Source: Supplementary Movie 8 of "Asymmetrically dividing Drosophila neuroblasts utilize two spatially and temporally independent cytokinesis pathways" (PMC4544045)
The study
The authors film neuroblasts, the asymmetrically dividing neural stem cells of the fly, in living larval brains dissected 96 h after egg laying. They compare wild-type, mutant, RNAi and drug-treated cells to test what the mitotic spindle, cortical polarity and the chromosomal passenger complex protein Survivin each do in cytokinesis.

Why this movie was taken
It is the wild-type reference for Pav, to be compared with a survivin (scpo) mutant. A wild-type neuroblast expresses Pav::GFP (green), a tagged kinesin-like protein of the centralspindlin complex, and mCherry::Jupiter (white), a microtubule and spindle marker. The caption describes a merged movie on the left and a white single-channel movie on the right, but the frames supplied show only one merged panel. Neighbouring cells are also visible. Imaging was by spinning-disc confocal, with a stated interval of 30 s; the printed clock (h:mm:ss) runs from 0:00:00 to 0:31:13 over 65 frames. Scale bar 5 µm.

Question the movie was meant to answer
Where is Pav in a wild-type neuroblast over the course of a division, and does its location change with time?

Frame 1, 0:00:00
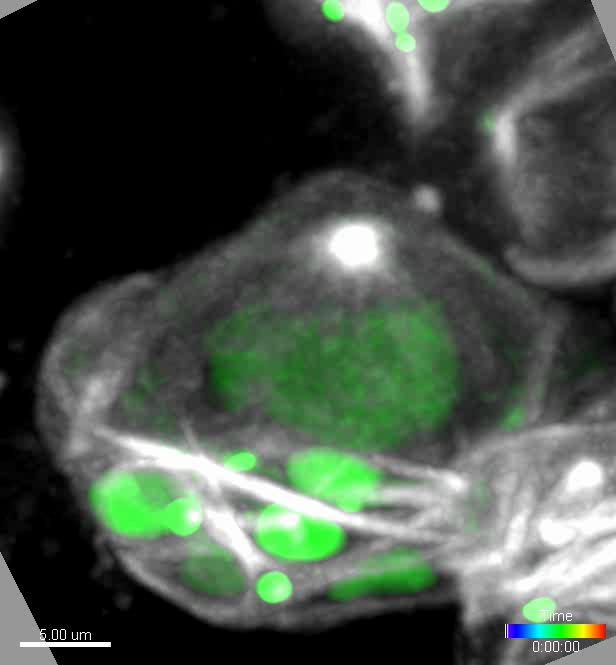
The large cell is a neuroblast, a neural stem cell that divides unequally to renew itself and bud off a small ganglion mother cell. In such divisions, spindle position and cortical polarity together place the furrow off-centre. Pav, a kinesin-6, pairs with the RacGAP Tumbleweed to form centralspindlin, which bundles antiparallel midzone microtubules and helps activate Rho through Pebble, so that actomyosin constricts at the right place. The experiment asks where Pav sits as this machinery is assembled and used, giving a normal reference for cells lacking Survivin.

The neuroblast has not yet built a spindle: Jupiter marks one intense centrosome with a faint microtubule aster reaching toward the nucleus. This is probably the apical centrosome, since it lies opposite the cluster of small cells, which are likely earlier progeny. Its strength suggests late interphase or early prophase, and a second centrosome may be weak or out of plane. Pav::GFP fills the nucleus diffusely, with a fairly clear edge against the cytoplasm, so the nuclear barrier is probably still intact and keeps most Pav away from microtubules and cortex. Small neighbours hold much more concentrated Pav, apparently in their nuclei; some compact round bodies could be midbody remnants of earlier divisions. Thick microtubule bundles run among them.

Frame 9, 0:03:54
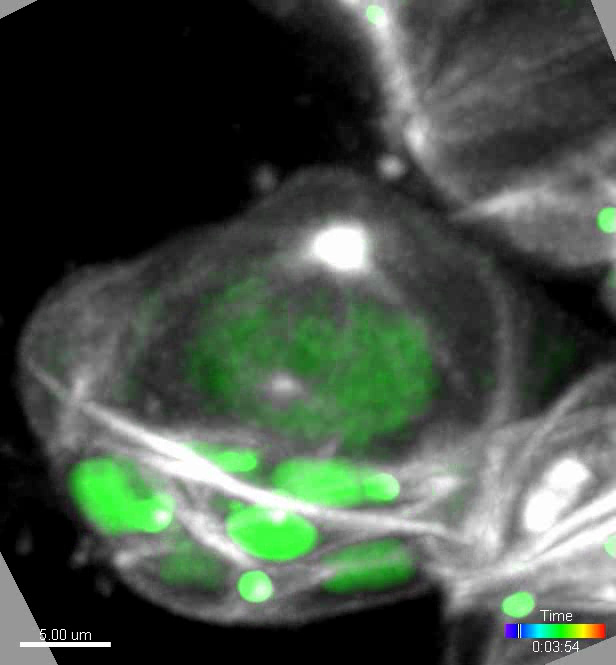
The neuroblast is probably moving through prophase, with a second microtubule-organizing centre now appearing. From about 1:28 to 1:57, a small Jupiter focus emerges over the basal side of the nucleus and becomes clearer, roughly opposite the still dominant apical centrosome. In fly neuroblasts generally, the basal centrosome sheds its pericentriolar material in interphase and recruits it again at mitotic entry, so this is probably that centrosome regaining its ability to nucleate microtubules. The neighbouring tissue shifts in view, however, so part of its appearance could be a change of focus. The apical aster sends faint fibres toward and over the nucleus, but there is no bipolar spindle yet.

Pav remains mostly nuclear, without enrichment at either centrosome or in a cortical band. Its patchier distribution and softer, uneven border may reflect condensing chromosomes and microtubules pressing on the nucleus; the retained contrast with the cytoplasm argues against full loss of the nuclear barrier.

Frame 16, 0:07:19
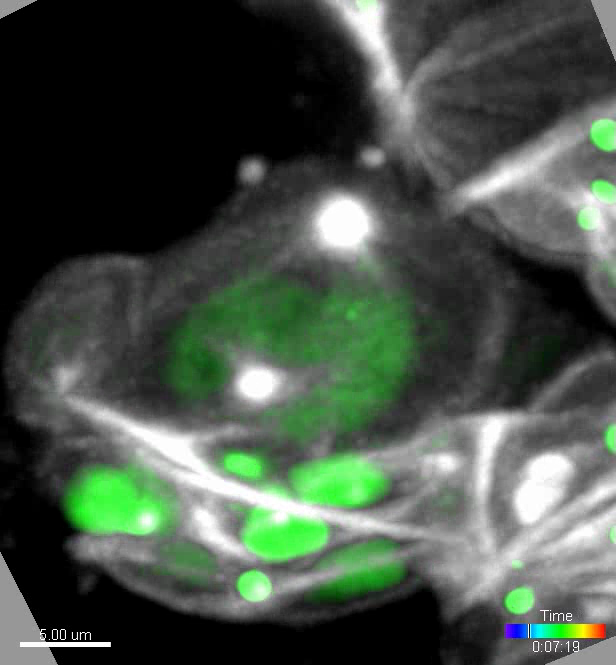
The neuroblast is maturing its second centrosome and moving its two centrosomes apart, and is probably now in late prophase. The basal Jupiter focus brightens steadily from a weak smear to a compact, intense spot with short fibres. This sustained rise fits renewed microtubule nucleation and makes a change of focus alone a less likely explanation; other work describes the same prophase maturation of a dormant basal centrosome in neuroblasts [PMC7433902], and in other fly cells Polo and Aurora A drive this step by recruiting pericentriolar material and γ-tubulin. Over the same three and a half minutes the distance between the centrosomes grows from about 8 to 10 µm, probably as their microtubules and motors push them around the nucleus. The apical centrosome stays larger and becomes rounder, so the two future spindle poles are in place but still unequal.

Pav is still held mainly in the nucleus, so the envelope probably remains a working barrier. By 7:19 a Pav-poor bay surrounds the basal centrosome, probably where its microtubules indent the envelope. Darker patches within the nucleus could be condensing chromosomes or the nucleolus. A small Pav dot persists in the nuclear area from about 4:23, clearest near 6:50; its identity is unclear. Pav shows no enrichment at the poles or cortex, and Jupiter shows no bipolar spindle.

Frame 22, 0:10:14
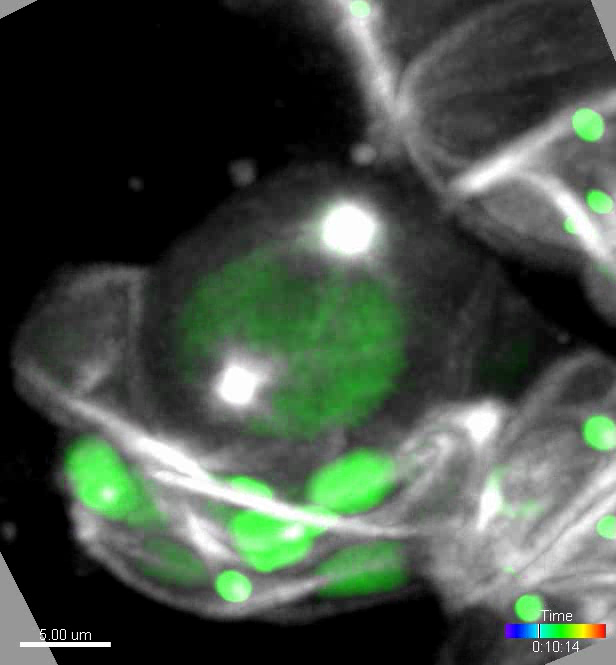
The neuroblast is still completing prophase, rounding up as its two centrosomes become more alike. Its outline changes from a broad, sloping shape toward a rounder one, consistent with mitotic rounding, in which cortical actomyosin stiffens and gives the spindle room, although tissue movement may contribute. The basal centrosome gains a stronger Jupiter signal and short radial fibres, and shifts from a bay within the Pav-filled area to the nuclear margin. The Pav-containing lobe beyond it shrinks and is gone by about 9:16. The nucleus may be rounding or turning, or a different optical section may now be in view. The poles stay about 10 µm apart, so this is repositioning rather than further separation.

Pav remains nuclear, though its border is hazier. Faint streaks cross the nuclear area, probably microtubules over the envelope or early leakage through it, but no spindle forms. Pav is still absent from poles and cortex. The small Pav dot is no longer distinct, so it was probably not a stable structure in this plane.

A small cell beside the neuroblast's basal side is probably dividing ahead of it. Its two closely paired Jupiter masses, likely the halves of a metaphase spindle, part and fade from about 8:18, and at 9:45–10:14 a curved Pav arc forms between their former positions. That is what a contractile ring assembling after anaphase would look like.

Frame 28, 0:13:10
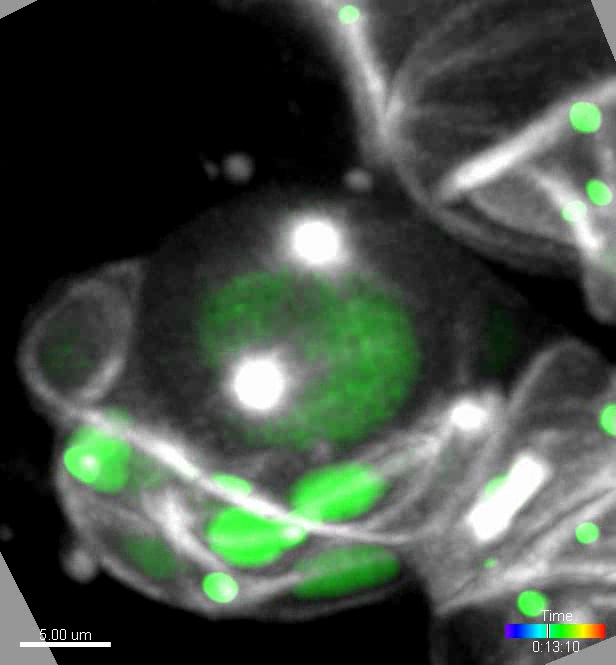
The neuroblast has nearly matched the microtubule output of its two centrosomes but is still in prophase. The basal centrosome's Jupiter signal enlarges steadily until it rivals the apical one, consistent with continued recruitment of microtubule-nucleating material. The line between the centrosomes turns and, mainly after 12:11, shortens in view from about 10 to 8.5 µm. That probably reflects rotation or tilt in depth rather than spindle assembly, because no dense fibre array joins them.

Pav still fills the nucleus, broken by a Pav-poor bay around the basal centrosome and by darker patches, probably the indented envelope and condensed chromatin. The persisting nuclear contrast weakens the earlier suggestion of Pav leakage. Pav remains unenriched at centrosomes or cortex.

The small neighbouring cell completes its own furrow. Its Pav arc grows until about 11:13, then draws in, and between 11:42 and 12:11 a dense Jupiter rod about 5 µm long forms inside it, leaving Pav as a cap at the rod's middle. This sequence fits a closing ring packing the central spindle into a bridge, and a simple change of focus would not produce it. Here Pav gathers into an arc about two minutes before the microtubules compact. The cell is probably one of the dividing progeny, though its lineage is not marked.

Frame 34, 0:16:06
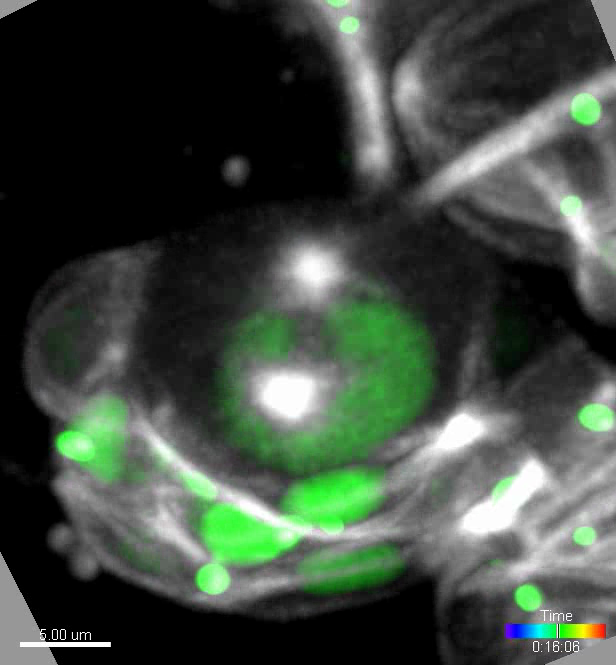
The neuroblast is probably at the end of prophase, its centrosomal microtubules pushing deeper into a nucleus that still holds Pav. The Pav-poor zone around the basal centrosome widens, clearly by 14:38, until nuclear Pav surrounds most of it. Between 15:36 and 16:06 this zone opens into a cleft reaching toward the apical centrosome, with faint Jupiter inside. Two asters indenting the envelope along one line would produce this; condensed chromatin excluding Pav, or a changed optical section, could contribute. Pav's smooth, well-contrasted outer border argues against general envelope breakdown, although fly nuclei can first open near the centrosomes.

The apical Jupiter signal now fades while the basal one stays intense, and their apparent spacing falls to about 7 µm. This probably reflects the axis tilting in depth, rather than the apical centrosome losing nucleating capacity. No spindle joins them, and Pav is not enriched at either pole or the cortex.

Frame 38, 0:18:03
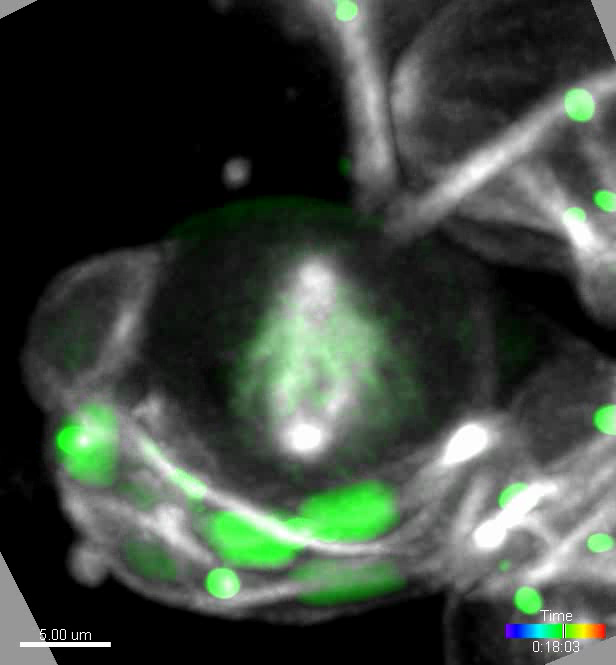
The neuroblast has broken its nuclear barrier and entered prometaphase, building a bipolar spindle where the nucleus was. By 16:35 nuclear Pav has dropped sharply and its smooth border has blurred, so the envelope became permeable within about 30 s of the previous note. Jupiter fibres then invade from both poles, and by 17:33 they join into a rough spindle that is denser and more tapered at 18:03. The asters shrink as fibres fill in, and pole spacing grows to nearly 9 µm, through spindle elongation, the axis levelling, or both. Dark gaps among the fibres are probably unlabelled chromosomes being captured.

Freed Pav goes three ways. Some apparently disperses, some overlaps the spindle fibres, consistent with microtubule binding, and a haze lingers around them, perhaps held by remnant membranes, since fly mitosis is often semi-open. A faint Pav crescent also appears along the apical cortex from 16:35 and persists, the first cortical signal seen here. No equatorial band exists yet.

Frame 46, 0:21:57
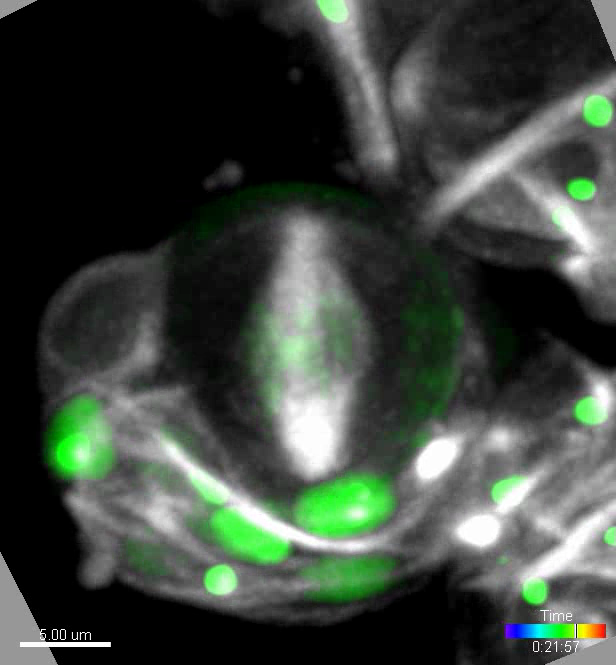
The neuroblast has turned its rough prometaphase spindle into a compact bipolar one and is now probably in metaphase. Pole spacing rises quickly from about 9 to 13 µm by about 20:00, then holds nearly steady, which argues against anaphase elongation having begun. Distinct Jupiter bundles, probably including kinetochore fibres, appear by 19:30. The spindle tilts, then swings back by 20:29 toward the apical-basal axis. In other work, cortical Pins and Mud pull on astral microtubules to hold this orientation.

Pav loses much of its surrounding haze and stays concentrated over the central spindle, largely absent from the poles. This could reflect microtubule binding or retention near the chromosomes; it is not yet a narrow midzone band. Pav also remains at the apical cortex and, from faint patches at about 20:00, builds a broader signal along one lateral side by 21:57. This may be early cortical recruitment, but its one-sidedness could reflect an oblique section, and no furrow is visible.

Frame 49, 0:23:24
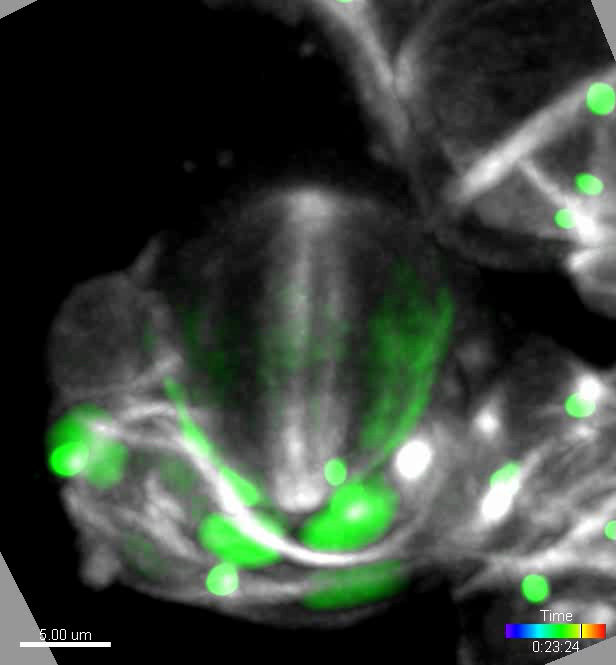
The neuroblast has probably entered anaphase, lengthening its spindle while its cortical Pav shifts from apical to lateral and basal. Elongation is under way by 22:26 and continues at about 1 µm per 30 s, so the poles are about 3 µm further apart by 23:24, as the tapered spindle opens into nearly parallel Jupiter bundles. The basal pole loses much of its intense signal, probably through microtubule reorganization, though a focus change may contribute. The cell stretches with it and narrows basally.

Apical Pav is still present at 22:26 and gone by 22:55, so it clears within about 30 s, just after elongation starts. Myosin does much the same in other neuroblasts, leaving the apical cortex about 20 s after anaphase onset [PMC5680339]. Lateral Pav was already rising and now strengthens into a broad zone reaching toward the basal side. Weaker signal on the opposite side, first seen at 22:26, supports true cortical recruitment over an oblique section, although some basal signal there may belong to neighbours. Whether the lateral Pav comes from the apical pool cannot be told here.

The spindle's own Pav weakens but does not vanish, remaining as a faint pool near the spindle's middle, where the Jupiter bundles are thinning. The cortex therefore gains Pav while an older spindle pool is at its lowest. Polarity or astral microtubules could guide this, with falling Cdk1 activity probably permitting it. No clear furrow has formed.

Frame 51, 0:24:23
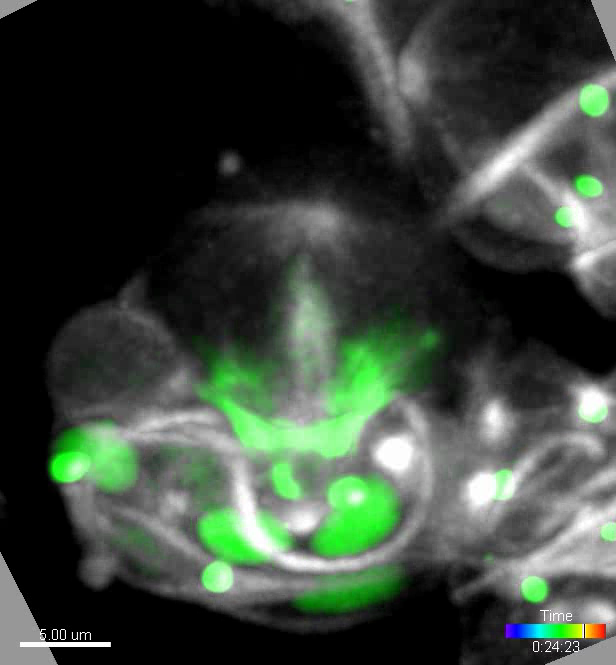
The neuroblast is now in late anaphase and begins cytokinesis, gathering cortical Pav into a basally displaced band as the furrow cuts inward. At 23:54 Pav strengthens on both sides of the cell, confirming that the lateral signal was genuine recruitment. Pav also brightens in the same frame over the middle of the spindle, halfway between the poles where Jupiter is thinnest, as expected for centralspindlin loading onto the antiparallel midzone. Within the next 30 s the lateral cortex bends inward and Pav spans a neck about 7 µm wide, about 12 µm from the apical pole and 4.5 µm from the basal one. The band probably combines the contracting ring seen edge-on or obliquely with Pav on microtubules crossing it.

The poles separate little further, so furrowing now dominates the shape change. Jupiter bundles narrow into a tapered central spindle whose Pav is weaker and more diffuse than the furrow's and lies mostly apical of it. The strongest Pav is therefore about 4 µm basal to the midpoint between the poles and does not coincide with this spindle pool, which fits a separately positioned cortical pool helping to activate Rho through Pebble; Rho activity itself is not visible. In other neuroblast studies Pav's partner RacGAP50C is likewise found at both midzone and furrow [PMC10238489]. The Pav body inside the forming basal daughter is of unclear identity.

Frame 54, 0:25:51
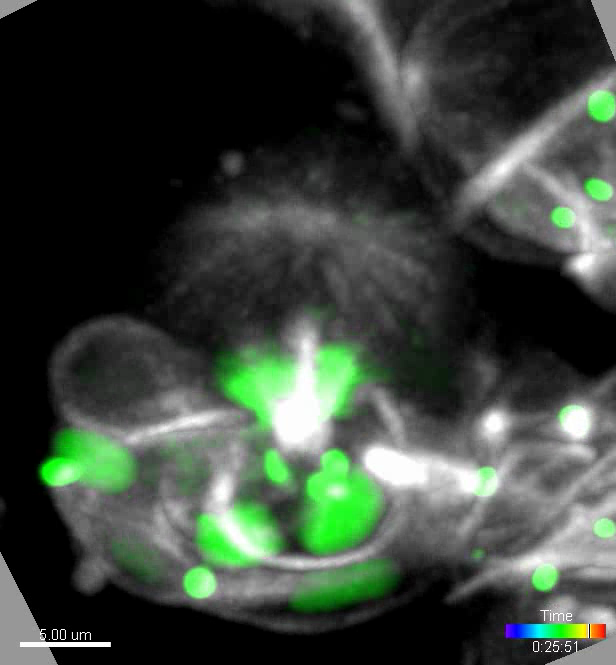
The neuroblast is constricting its furrow and compacting the central spindle, probably in early telophase. The Pav zone shrinks steadily from about 13 to 8 µm across, and its basal edge narrows most. At 24:52 and 25:21 Pav forms a curved band around a Pav-poor interior, which supports a contracting ring seen obliquely. Lateral tails of Pav are lost as it tightens, probably drawn in by actomyosin contraction, though cortical Pav could also be released.

Microtubules reorganize on a different schedule. The apical end of the central spindle retreats about 3 µm, while Jupiter rises abruptly at the neck from 25:21 and forms a dense bundle by 25:51. The closing ring probably packs the antiparallel fibres together, with centralspindlin crosslinking helping, but the saturated merge hides how much Pav sits inside the bundle. The Pav band thus forms before this compaction, the same order seen earlier in the small neighbouring cell, so it is not peculiar to this one division. Faint fibres now fan through the large apical cell, probably its regrowing aster; the basal pole has faded.

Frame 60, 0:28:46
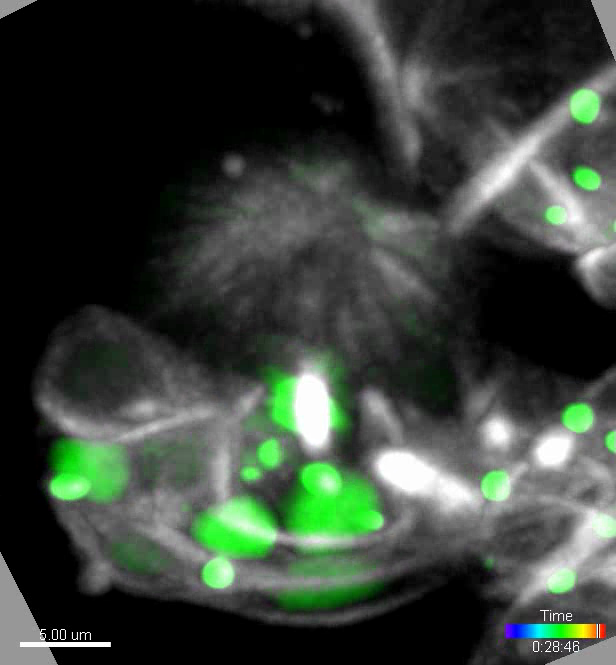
The neuroblast has closed its furrow down onto the central spindle and is probably in late telophase, turning that bundle into an intercellular bridge. Pav shrinks from a zone about 8 µm across to a compact collar of about 4.5 µm, mostly by 27:48, and then holds nearly steady. The faint, wide Pav wings disappear as it tightens. This slowing is expected once a ring meets packed microtubules, although complete closure cannot be judged here.

Meanwhile the tapered Jupiter bundle loses its apical spike and becomes a smooth rod about 5 µm long, which narrows after 27:18. Pav now flanks its middle on both sides, so the cortical and midzone pools seem to converge, probably as an early midbody; saturated Jupiter still hides the core. No nuclear Pav has returned to the apical cell, whose aster keeps spreading. A very faint, patchy Pav haze does return to that cell's periphery, which was clear of Pav at 24:52–25:21. It could be Pav spreading from the ring over the cortex, as myosin does in neuroblasts at this stage [PMC10238489], but it is close to the limit of detection. Two small Pav bodies beside the bridge remain unidentified.

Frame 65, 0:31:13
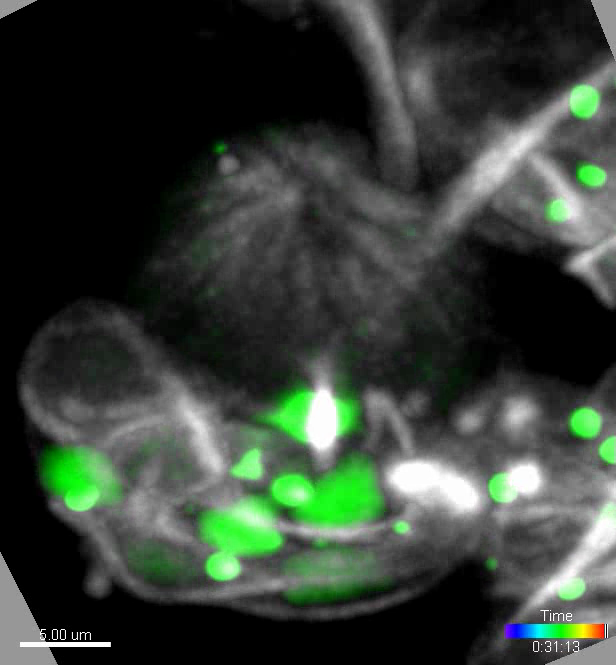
The neuroblast is consolidating its intercellular bridge in late telophase, with Pav gathering ever closer to the bridge's middle. The Jupiter bundle shortens gradually from about 4.5 to 3.5 µm and thins slightly, leaving faint tails toward both daughters. Microtubules outside the antiparallel overlap are probably disassembling, while centrosomal ones persist elsewhere. Pav loses its apical halo and flattens along the bridge, becoming a disc with tapered sides. It is about as wide as before or slightly wider, so this is axial compaction rather than further ring closure, and fits a maturing midbody.

The apical daughter's aster resolves into longer fibres radiating from a focus near the apical cortex, consistent with return to an interphase array. Its nucleus has not visibly reaccumulated Pav; the faint peripheral Pav haze is strongest near 29:15 and then fades slightly. The bridge remains intact, so abscission is not seen.

Over the division, Pav thus moved from nucleus to spindle region and apical cortex, then to the lateral and basal cortex, the furrow and finally the bridge. A mid-spindle pool accompanied it throughout, weakest as anaphase began, so the cortex became the stronger Pav site before the midzone bundle compacted.

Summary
A neuroblast divides unequally by combining an off-centre furrow with a central spindle. Pav, in centralspindlin, can serve both by helping activate Rho at the cortex and by bundling antiparallel microtubules.

Here the nucleus held Pav until about 16:06, while a weak basal centrosome gained microtubule output (from about 1:28) until it rivalled the apical one. The nuclear barrier opened by 16:35. Pav then overlapped the growing spindle and formed a faint apical cortical crescent. The spindle was compact and bipolar by about 20:00 and began to elongate, probably in anaphase, by 22:26.

Apical Pav cleared between 22:26 and 22:55 while lateral-basal Pav strengthened, marking a basally displaced furrow by 24:23. From 24:52 the Pav band tightened like a contracting ring, and from 25:21 a dense Jupiter bundle formed in the neck. By 27:48 Pav was a compact collar, probably an early midbody. At 31:13 the bridge was intact, the large daughter had regrown an aster, and abscission had not been seen. A small neighbouring cell ran the same last steps earlier: a Pav arc from 9:45, then a dense Jupiter rod inside it by 12:11.

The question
Pav's location clearly changes with time. It is nuclear through prophase (0:00–16:06), then on the spindle region and apical cortex (18:03). Lateral cortical signal appears by 21:57 and broadens basally at 23:24. Pav concentrates at the furrow, with a weaker central-spindle pool, at 24:23, and around the bridge at 31:13.

The movie answers the question clearly for this sequence in one cell, but only partly for the midzone. A faint mid-spindle pool persists from metaphase, is weakest near 22:55 and brightens again by 23:54, so cortical Pav becomes the stronger pool early but does not simply precede midzone Pav. Later, saturated Jupiter hides Pav in the bundle's core, and the Pav-only panel is missing. In the companion scpo movie Pav forms only weak, broken lateral patches, with no clear apical crescent or compact bridge collar. That suggests Survivin helps concentrate it, but the mutant cell starts binucleate, has extra poles and may be shown at a different brightness, so the two are not closely matched.

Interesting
Apical Pav appears at the cortex within about 30 s of nuclear opening and clears at anaphase. Later work from this field also notes cortical Pav by metaphase, and apical myosin clearing about 20 s after anaphase onset [PMC5680339]; in the companion myosin movie, myosin is likewise apically enriched early and cleared in anaphase. Apical Pav could reflect polarity-dependent binding, an association with that actomyosin, or simply a cortex ready to bind released Pav. I am fairly sure of the signal, unsure of its cause. Imaging Pav with aPKC or Pins, in polarity mutants and after colcemid, would test this.

At 24:23 the spindle's Pav lies mostly apical of the strongest cortical Pav, which sits about 4 µm basal to the midpoint between the poles. The pools may be positioned separately and merge as the furrow closes. My confidence is moderate, because the section may be oblique. Volumetric imaging, with photoconvertible Pav to follow each pool, could decide.

The regrown apical aster has no visible nuclear Pav beside it at 31:13, whereas the small neighbours' nuclei are bright. In other neuroblasts the nuclear barrier is rebuilt only in late telophase [PMC8491657], so re-import may just be starting; Pav may also be depleted by degradation or bridge retention, or the nucleus could be out of plane. My confidence is low. Longer imaging with a nuclear-envelope marker and photobleaching would distinguish these.

